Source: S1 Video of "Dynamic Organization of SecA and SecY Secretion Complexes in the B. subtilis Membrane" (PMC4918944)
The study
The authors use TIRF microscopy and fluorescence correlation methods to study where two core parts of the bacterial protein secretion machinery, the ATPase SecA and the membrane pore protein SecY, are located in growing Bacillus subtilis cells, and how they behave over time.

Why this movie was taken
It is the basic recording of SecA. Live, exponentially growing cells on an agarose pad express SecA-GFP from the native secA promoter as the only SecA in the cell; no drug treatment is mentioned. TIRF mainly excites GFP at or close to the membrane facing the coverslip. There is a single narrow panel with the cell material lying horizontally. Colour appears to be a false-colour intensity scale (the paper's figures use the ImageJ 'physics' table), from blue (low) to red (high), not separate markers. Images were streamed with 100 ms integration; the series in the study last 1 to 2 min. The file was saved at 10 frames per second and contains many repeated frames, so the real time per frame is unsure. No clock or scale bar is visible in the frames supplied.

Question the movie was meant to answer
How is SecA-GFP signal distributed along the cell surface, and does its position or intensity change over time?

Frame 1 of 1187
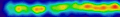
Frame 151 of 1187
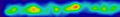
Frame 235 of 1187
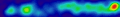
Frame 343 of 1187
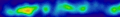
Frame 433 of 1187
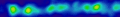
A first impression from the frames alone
Short-lived SecA clusters keep returning to the same few membrane places. Clusters often last only one or a few images, yet the inner near-end site is filled in frames as far apart as 343, 407, 433, 847, 1036 and 1084, and the notes put its occupancy near 80%, against about a third in the weakest zones. The place therefore outlasts its occupants. Inference: a slower scaffold such as SecYEG islands, anionic lipids or membrane-bound ribosomes keeps a memory of position while SecA exchanges. Membrane lying closer to the coverslip, or uneven illumination, could give the same map.

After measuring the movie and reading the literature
Uneven SecA brightness map, not proven memory sites
In one chain of three bacteria the secretion motor SecA stays mildly brighter at a few places during the movie, reproducibly inside two of the three cells, but a fixed unevenness of signal explains the apparent returning of clusters and the movie cannot show a hidden scaffold.

SecA is the motor that pushes proteins through the bacterial membrane. The first reader saw short-lived SecA-GFP clusters returning to the same places and proposed a slower scaffold that remembers position.

First, what cannot be tested: no membrane dye, blank field, DNA marker or second SecA movie is available, so the cause is untested. And one part failed: the third cell, with both far sites, shows no map of its own (p=0.12; r -0.09 without the first 100 images).

What is seen: in this one strip the averaged profile has peaks at x=12, 29, 61, 90 and 113 px and main troughs at 48 and 77, and time quarters agree better than shifted controls (r 0.49, p=0.0008). Inside cells the map is reproducible in two of three. A cluster lies at the inner site in 75% of images, against 29-47% at troughs, and linked clusters last a median of two images, near the reader's figures. But the fixed map is 9% of the variance and the first quarter resembles the later ones weakly.

The 'returning' is weaker still. The inner site has no excess of track starts; clusters there last longer. When clusters were shifted at random and a fixed gain or offset imposed, the return statistics came out as observed. Stays at x=29 slightly exceed some gain surrogates but no offset surrogate. No extra memory is needed, though a permanent scaffold could itself be the offset.

The paper's Fig 1, apparently this strip, outlines three cells joined near x=50 and 80, by the deepest troughs. Membrane curving from the coverslip should be dim there (established TIRF optics). Sites are also brighter at their dimmest. Against a purely optical account, the map survives masking of junctions and variance does not scale as pure gain. Published pole and mid-cell enrichment (PMC10930709) fits the mid-cell maximum of cell 1 but not those of cells 2 and 3.

GFP-SecY shows no fixed map in 0 of 1 movies (p=0.22), with 80-90% power for a map like SecA's. That gives no support to SecY islands, but it is another strip.

The authors concluded that SecA has no preferred addresses, from projections. Their S2-S4 Figs were not supplied. My judgement: a weak, real unevenness in one strip, most likely mainly optical (about 60%); a remembering scaffold about one in ten. The claim extends to no cell beyond these.

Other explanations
1. Ordinary pole/mid-cell enrichment, about 20%. For: x=29 is exactly mid-cell in cell 1 (fraction 0.50); PMC10930709 reports confined SecA at poles and cell middle. Against: mid-cell maximum in 1 of 3 cells; cell 2 peaks at 0.37 and cell 3 at 0.85; the junction-side poles of cells 1 and 2 are dim (0.82). Untested: no DNA or ribosome marker.

2. Slow scaffold with position memory (SecYEG islands, anionic lipids, bound ribosomes), about 10%. For: within-cell map in 2 of 3 cells; longest mean life at x=29 (5.85 images), slightly over some gain ranges. Against: no excess of track starts; return ratios need no added memory; no map in 1 of 1 SecY movie despite 80-90% power; cell 3 fails. Not excluded: a permanent scaffold would itself act as a fixed gain or offset, so the surrogates reject extra memory, not a scaffold.

3. Chance from slow hotspots (3-12 s in the paper), about 10% for the whole map. For: sampling noise (23%), cell 3, weak agreement of the first quarter. Against: whole-strip p=0.0008, cells 1 and 2. One strip; p values approximate.

4. Drift or display artefact, low. Lateral centroid moves up to about 0.8 px and the left edge about 1.7 px; this may shift the balance between x=12 and 29. Not corrected by registration.

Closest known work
NEAREST: PMC4918944 (source, opened): same SecA-GFP, probably the same strip; transient foci, 3-12 s hotspots, no preferred addresses. Left as new: only a weak averaged map in one strip (2 of 3 cells), of unknown cause.
PMC10930709 (opened, passages read): B. subtilis SecA single molecules; pattern like ribosomes, confined tracks at poles, cell middle and periphery. Same: preferred regions. Differs: pooled over cells, no return to discrete sites in one cell; only 1 of my 3 cells has its maximum at mid-cell.
PMC10552229 (opened, passages read): amylase secretion zones stay for minutes while SecA and SecDF foci are more mobile; SecA dwell about 300 ms. Same: lasting place, mobile SecA. Differs: zones are overproduced cargo in the wall, in transition/stationary phase.
PMC7809386 (opened, passages read): E. coli SecA evenly distributed along the membrane, with a temporarily immobile state; no recurring sites in what I read.

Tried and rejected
Pole/mid-cell folding: mid-cell maximum in 1 of 3 cells, so I lowered that reading. Cell 3 alone: no map under any split. Repeated decoded images: none. 'Independent arrivals' (no cluster within 5 px in the previous 5 images): 70 events, peaking at troughs and edges because occupied sites rarely qualify; the profile did repeat across quarters (p=0.0004), but it runs opposite to the sites; set aside as biased. Track starts alone repeat across quarters weakly (p=0.034) without excess at x=29. Transverse width as height proxy: r -0.46 SecA, +0.42 SecY, uninformative. Two-half tests: whole strip p 0.006-0.010, masked cells 0.013-0.042, cells 1+3 without the first 30 images p=0.06. SecY with six parts: p=0.063, a hint but not significant. Matching snapshot Fig 1A to a frame: not found.

